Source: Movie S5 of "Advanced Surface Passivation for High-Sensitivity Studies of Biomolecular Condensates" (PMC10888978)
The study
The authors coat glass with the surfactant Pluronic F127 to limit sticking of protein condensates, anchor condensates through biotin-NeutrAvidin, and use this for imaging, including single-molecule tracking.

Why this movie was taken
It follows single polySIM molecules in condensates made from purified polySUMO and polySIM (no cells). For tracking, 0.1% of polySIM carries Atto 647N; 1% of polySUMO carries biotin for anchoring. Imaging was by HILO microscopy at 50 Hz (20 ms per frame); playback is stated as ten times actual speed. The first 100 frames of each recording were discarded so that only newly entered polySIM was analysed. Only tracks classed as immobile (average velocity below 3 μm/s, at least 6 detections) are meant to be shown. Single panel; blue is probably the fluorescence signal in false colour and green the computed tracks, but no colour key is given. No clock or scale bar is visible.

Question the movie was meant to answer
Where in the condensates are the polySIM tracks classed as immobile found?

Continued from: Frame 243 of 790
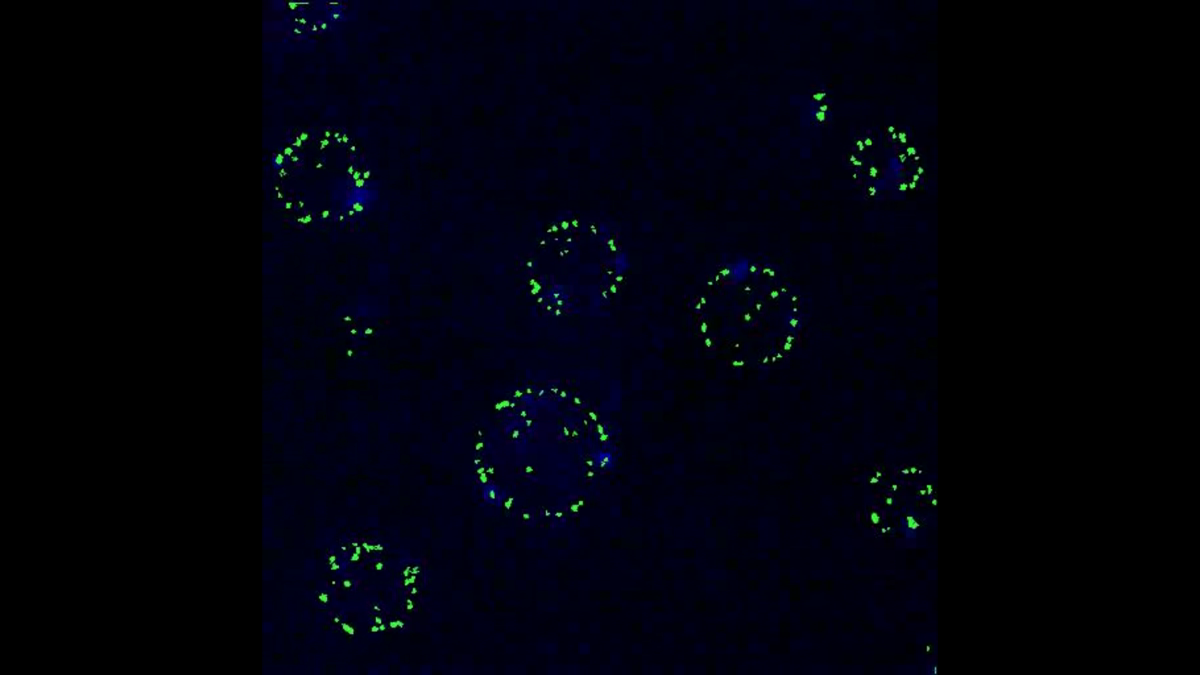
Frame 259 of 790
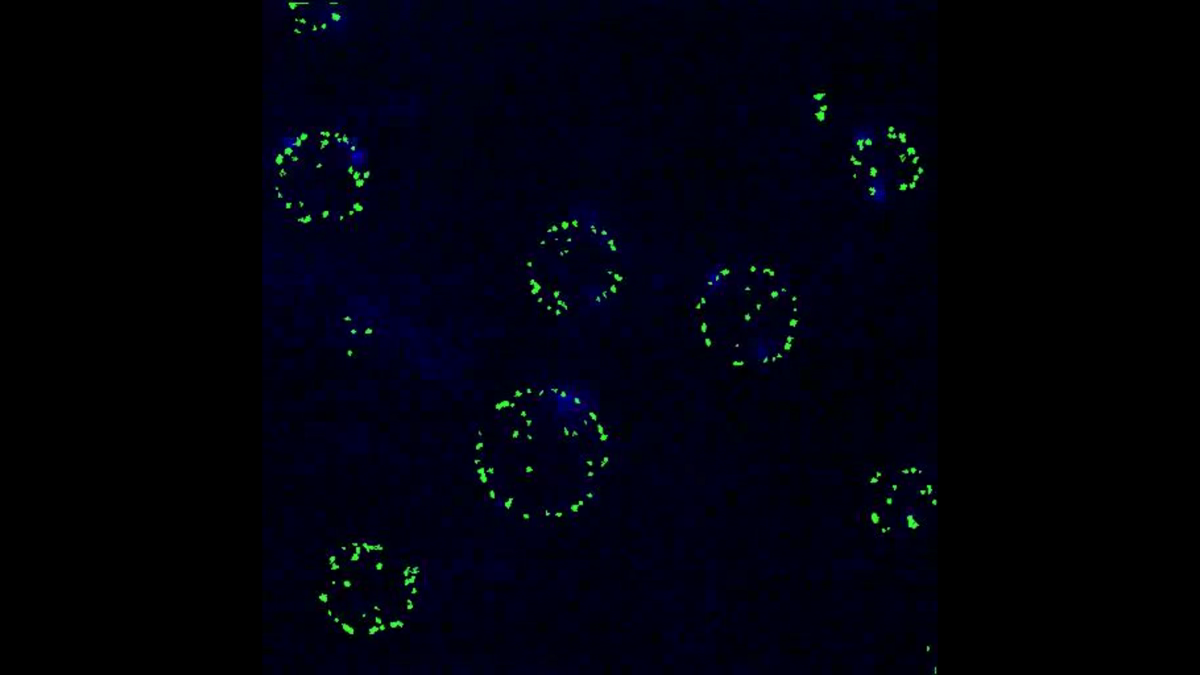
PolySIM capture continues mainly along established edges, at a similar pace, with roughly ten new or enlarged compact tracks. The central condensate gains sites on its upper-right flank, lower-right flank and base; the large one gains one on its lower-right edge, where a molecule lights up, stays for several frames and then goes dark, leaving a track. The lower-left condensate also gains an edge site just after signal appears there.

Some holding is farther in: the large and lower-right condensates each gain an inner track, and the upper-right one gains a track just inside its flank near earlier diffuse signal.

Not every visit to the edge qualifies as immobile. A bright patch on the left condensate's right flank stays nearly in place for several frames, then fades without a clear new track. Because it hardly moves, it is probably polySIM held out of focus rather than a fast-moving chain, so the map can miss slow molecules as well as exclude mobile ones. Fresh patches now sit at the edges of the left and large condensates, too recent to classify. The small isolated site gains no track.

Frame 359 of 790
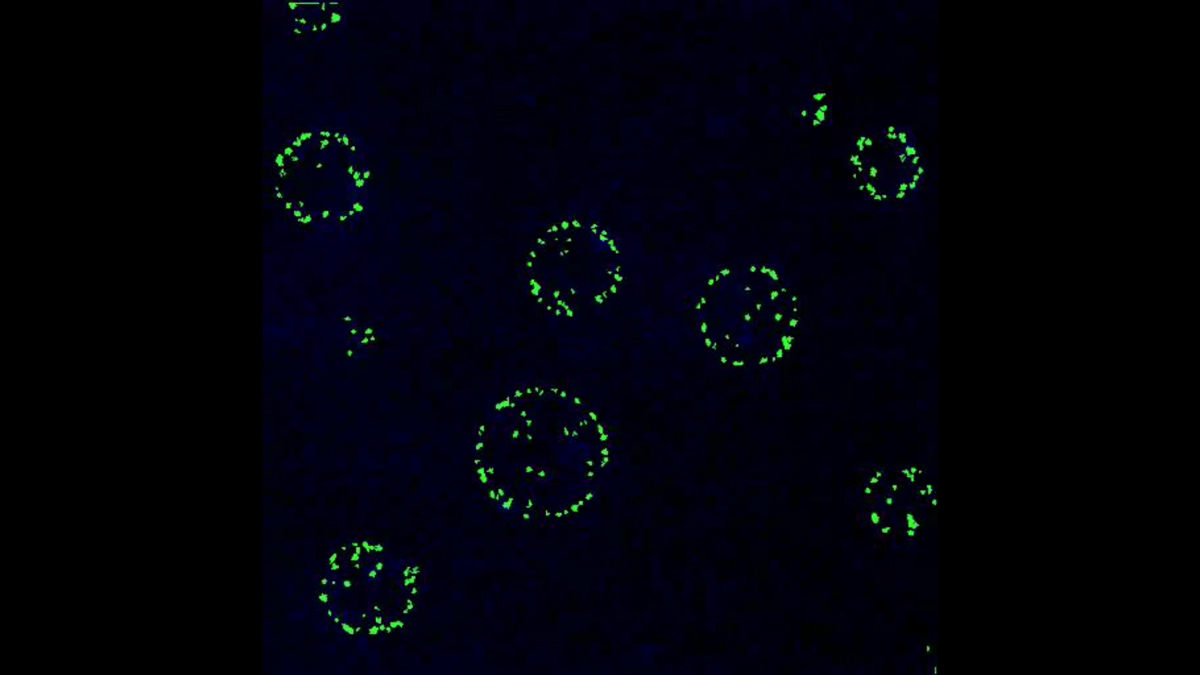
PolySIM continues to be held mainly at condensate edges, and the remaining open stretches are closing. The upper-right condensate now has tracks across its base, where diffuse signal preceded them, and the large one gains sites along its lower-left flank and near its base.

Some chains are also held deeper inside. In the lower-left condensate, a spot lights up well inside the edge and leaves a compact track before going dark. The right-central condensate likewise gains an inner track where signal had just appeared, and the large one gains a track near its middle. Two other diffuse patches inside the large condensate leave no track, so visible polySIM does not always qualify as immobile.

The bright patch at the large condensate's upper-right edge shifts slightly along it and fades without a clear new track. The small isolated site gains two tracks, and the small cluster beside the upper-right condensate also grows. Repeated capture suggests small condensates, though sticky glass patches remain possible.

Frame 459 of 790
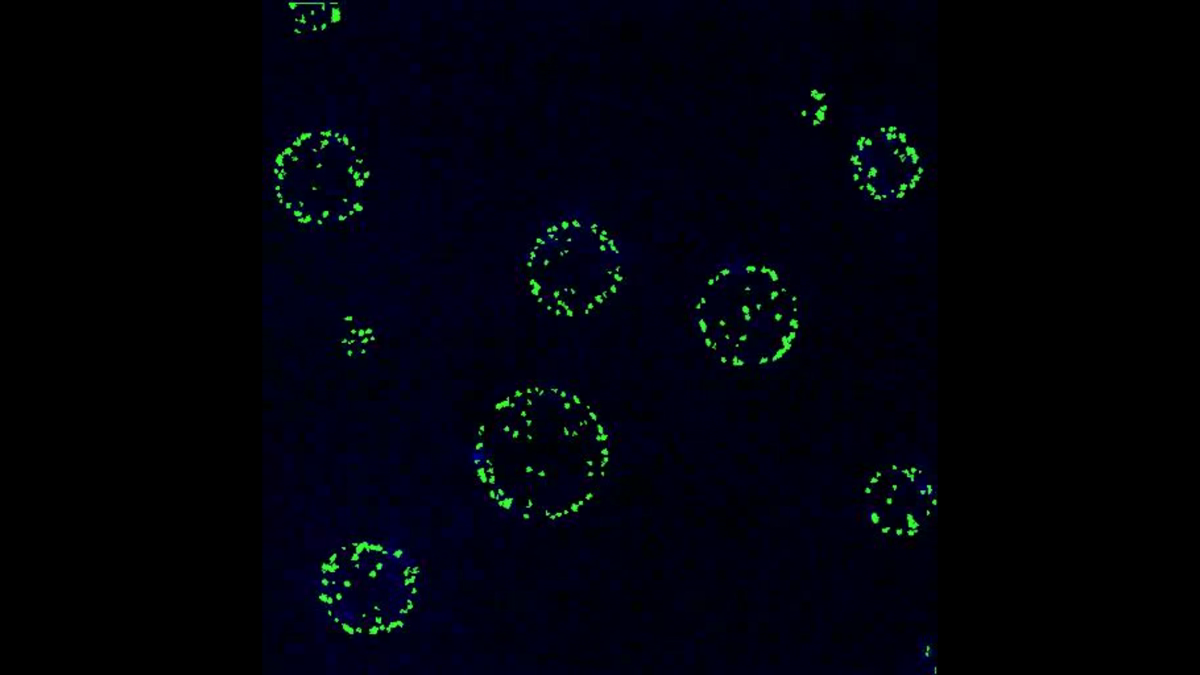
Condensate edges still capture most of the polySIM, and the new tracks land on the outlines drawn earlier. The droplets therefore have not noticeably drifted, grown or fused, as expected if biotin-NeutrAvidin anchors them. The lower-left condensate fills its left flank and top, including an upper-right site that stays lit for a while before its track appears. The upper-right and lower-right condensates fill gaps at their bases.

Several molecules are also held farther in. A spot appears within the left condensate, well away from its edge, and leaves a compact track, while similar spots leave tracks just inside the edges of the central and large condensates. The right-central condensate gains inner tracks too, one near lingering signal. These chains probably engage SUMO in the interior, though some could lie on upper or lower surfaces.

The small isolated site gains about four tracks within the same compact area, further favouring a small condensate over chance sticking, although a sticky glass patch is not excluded.

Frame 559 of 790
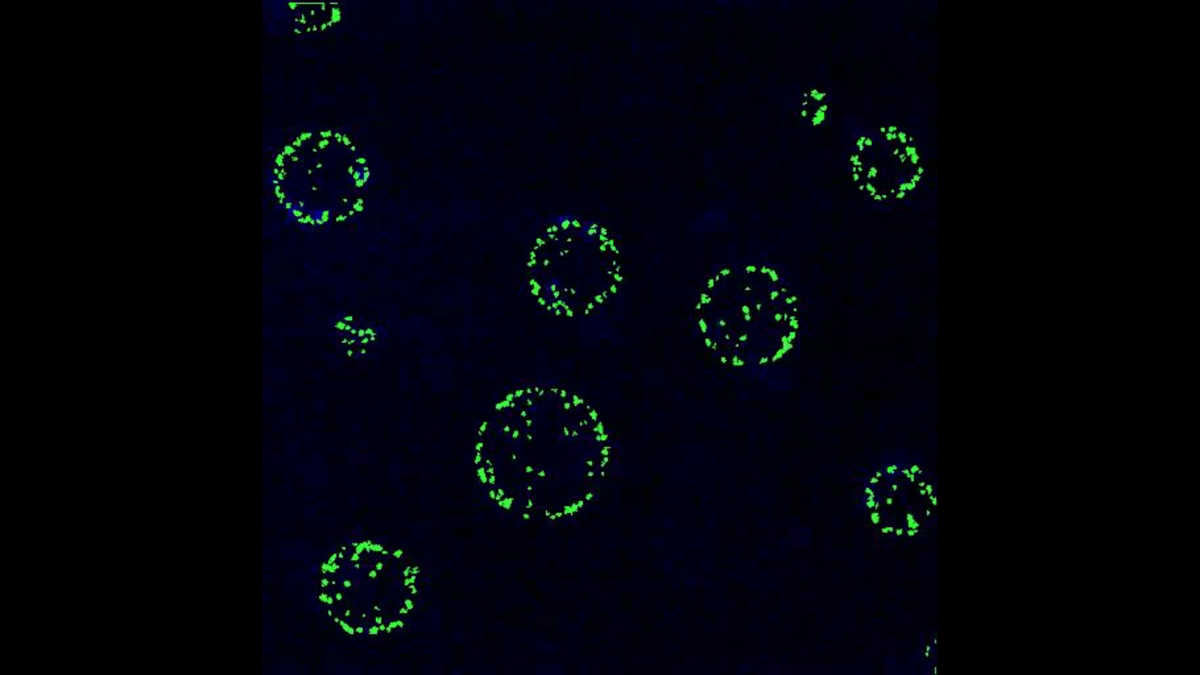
PolySIM is still captured mainly at condensate edges, and most newcomers now land on or beside older tracks, as expected if the same interface keeps taking up chains from solution. The left condensate gains sites on its left and upper-right flanks, the large one on its right flank and lower-right base, and the lower-right one fills its left side and top. On the central condensate's upper-right flank, diffuse signal lingers and a track then forms there, consistent with a chain slowing as its SIMs engage SUMO.

Little holding is added deeper inside: the large condensate gains about two inner tracks.

At the small isolated site, signal appears just outside its left edge, a track forms there, and fainter signal then shows on the opposite side. The small cluster beside the upper-right condensate gains tracks on its left, leaving a sparse middle. That edge-like layout modestly favours a small condensate over a sticky glass patch.

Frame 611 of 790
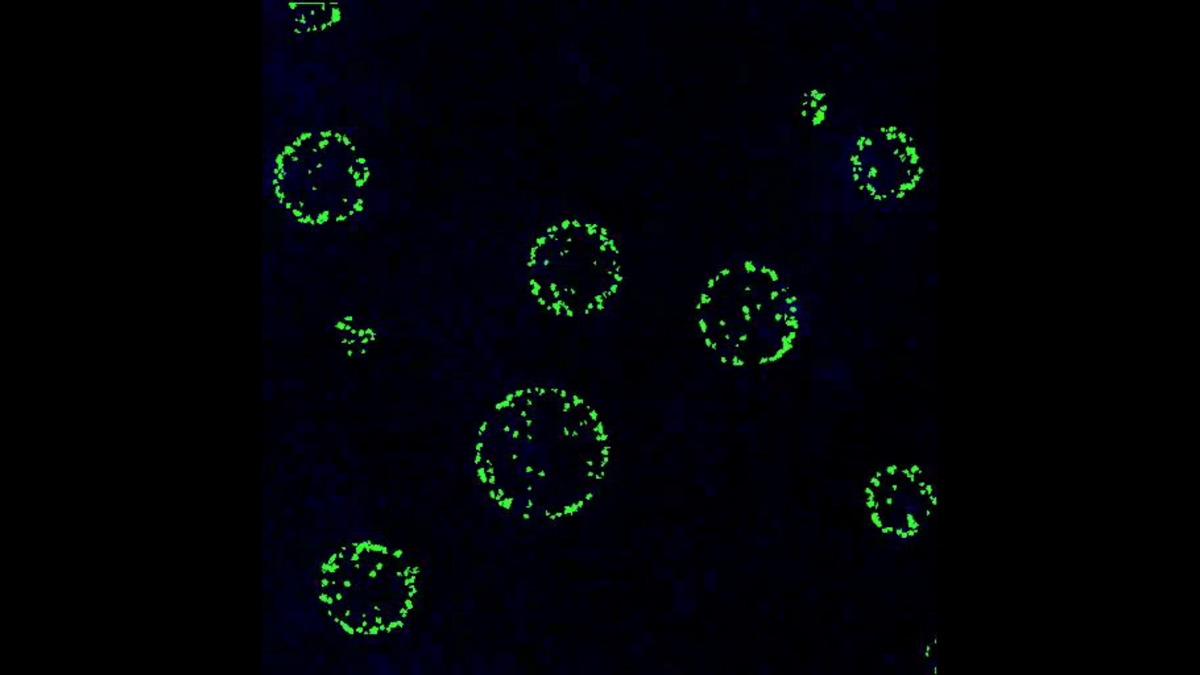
PolySIM capture continues at condensate edges at close to its earlier pace, mostly adding to older tracks over this shorter interval. At the top of the right-central condensate, signal appears on the outer edge, lingers, and the tracks there grow into a larger cluster; its right flank also gains sites near fresh signal. The left condensate's base track enlarges after prolonged signal, the lower-right one gains at its base, and signal at the large condensate's top is followed by slight growth of the tracks there. Such re-use of the same stretches fits rebinding or successive captures where SUMO sites are available.

Not every visit counts as immobile. Signal on the large condensate's left flank vanishes without a clear new track. Inside the upper-right condensate, diffuse signal appears at different places with only slight track growth, so much of it is probably more mobile or defocused polySIM.

The small cluster beside the upper-right condensate gains a track in its middle after signal there, which weakens my edge-like reading of it. The small isolated site gains none, so the faint signal seen there earlier added no support.

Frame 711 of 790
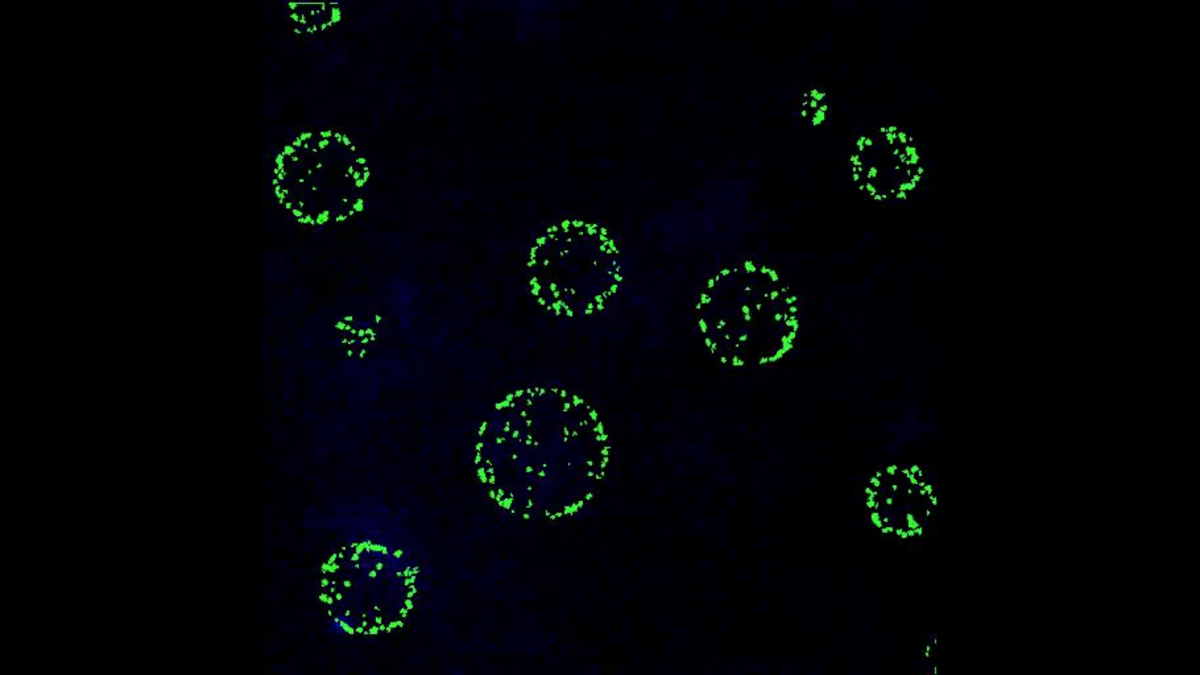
Capture of polySIM slows to about half its earlier pace, and an unusually large share of the new holding lies inside condensates. The large condensate gains about half a dozen inner tracks: bright signal appears near its middle, then in its upper-left interior, and compact tracks form at or beside those places before it goes dark. About 40% of the new track area in the larger condensates lies inside the outer quarter of the radius, against 10 to 20% in the last few intervals. These chains probably engage SUMO within the network, though some may lie on the upper or lower surface, and new edge tracks that land on old ones are easily missed.

The slowdown does not mean the edges are saturated: only one polySIM in a thousand is visible, and tracks persist after molecules leave. Bleaching of labelled polySIM is a more likely cause, although these frames cannot prove it.

The left condensate gains small tracks just inside its top, where signal appeared first, and deeper inside its left half, while a bright patch at its base leaves none. Fresh signal at the lower-left condensate's base is too recent to classify.

The small isolated site gains one track outside its previously compact cluster. This could mark part of a wider droplet edge, but a lone outlier could equally be polySIM stuck to the glass.

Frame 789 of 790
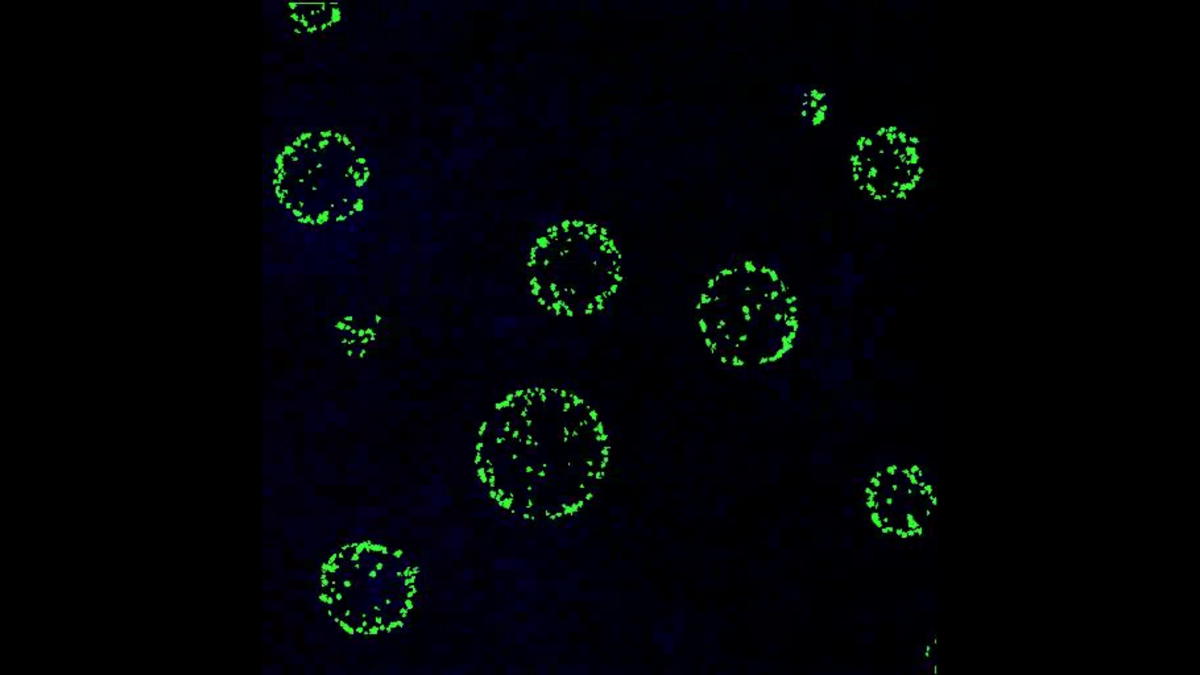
PolySIM capture stays slow to the end, with only a few new tracks, and these again favour condensate edges. On the central condensate's upper-left flank, signal appears and the track there then enlarges. The top of the upper-right condensate likewise gains a little after signal lingers there, and the top of the large one fills in. All fit chains pausing as their SIMs engage SUMO at the interface.

Other visits leave no clear track: signal just inside the right-central condensate's lower-right flank and at the lower-right condensate's edge simply disappears. A bright spot just inside the left condensate's base leaves only a tiny track. Neither small cluster clearly gains tracks.

Overall, immobile polySIM lies mainly at droplet edges: the outer quarter of the radius, less than half of a droplet's projected area, carries about 75 to 87% of the track area in the larger condensates. The companion recording of mobile tracks in the same field fills the interiors instead, with only about 40 to 50% in that outer band. Labelled chains therefore do reach the middle and move there, so bleaching before deeper entry cannot explain the ring alone. Interfacial SUMO binding and trapping where droplet meets glass both remain possible.

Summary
Multivalent polySUMO and polySIM are known to cross-link through weak, reversible contacts (about 15 to 20 μM per SUMO-SIM pair in one such system [PMC10859935]), building a dense phase that exchanges molecules with solution. Here, rare labelled polySIM chains reveal where chains pause. By frame 3, about a dozen compact tracks mark held molecules. From frames 9 to 39, newcomers trace rings, and by frame 163 several separate condensates show edge-favoured holding with sparse inner sites. Lit molecules often go dark while their tracks remain, so the map is cumulative. From frames 243 to 459, remaining gaps fill and inner sites increase; outlines stay in place, as expected for anchored droplets. Capture keeps a fairly steady pace until about frame 611, then falls to roughly half, possibly because labelled chains bleach, though overlap hides some additions; from frames 611 to 711 an unusual share of new tracks is interior. The glass between condensates stays almost free of tracks. Each movie frame probably spans several 20 ms exposures, because the companion mobile tracks lengthen by many steps within two frames. At the stated tenfold playback and a usual 30 frames per second, the movie would cover about four minutes, so a molecule lit for only a few frames may have been held for a second or more; exact times remain uncertain.

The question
PolySIM classed as immobile is found mainly at condensate edges, with fewer tracks inside and almost none on the glass between. In the seven larger condensates, the outer quarter of the radius (about 44% of the projected area) carries roughly 75 to 87% of the immobile track area. Molecules spread evenly over a whole sphere's surface would put only about 66% there, so projection alone does not readily account for the ring unless imaging selects a mid-height slice. Mobile tracks from the same field (Movie S6) fill the interiors, with about 40 to 50% in that band; labelled chains do reach the middle, so bleaching before deeper entry is not a sufficient cause. Edges are inferred from the tracks themselves, without a separate condensate marker. The movie does not show why edges hold more. Interfacial SUMO binding and trapping at the droplet–glass contact remain possible. In simulations of similar sticker polymers, incoming chains can touch a droplet surface briefly without entering [PMC11424094]; whether polySIM does so here is untested.

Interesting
1. Some edge stretches collect dense tracks, such as the lower-left flank of the large condensate and the lower-right flank of the right-central one, at close to twice the mean for their rims. Free SUMO sites or anchors may be unevenly distributed. Confidence is moderate for the pattern, low for the cause. Image labelled biotin-polySUMO alongside polySIM, and compare clustering with randomised edge positions.

2. The two small clusters fill with tracks without a clear ring. In the companion movie both also hold about as much mobile as immobile track area, while bare glass shows almost none of either, which favours small condensates whose edge and interior blur together over sticky glass patches. Confidence is moderate. Mark the dense phase in another channel and plot radial track density against droplet size.

3. Several diffuse signals precede compact tracks at the same place, for example inside the large condensate by frame 77. Chains may slow as more SIMs engage, or come into focus; in other condensates, proteins switch between confined and mobile states [PMC10264073]. Some stationary patches gain neither an immobile nor a mobile track and are probably out of focus. Confidence is low to moderate. Track unfiltered molecules in three dimensions and vary the number of SIM repeats; longer pauses with more repeats would support binding.

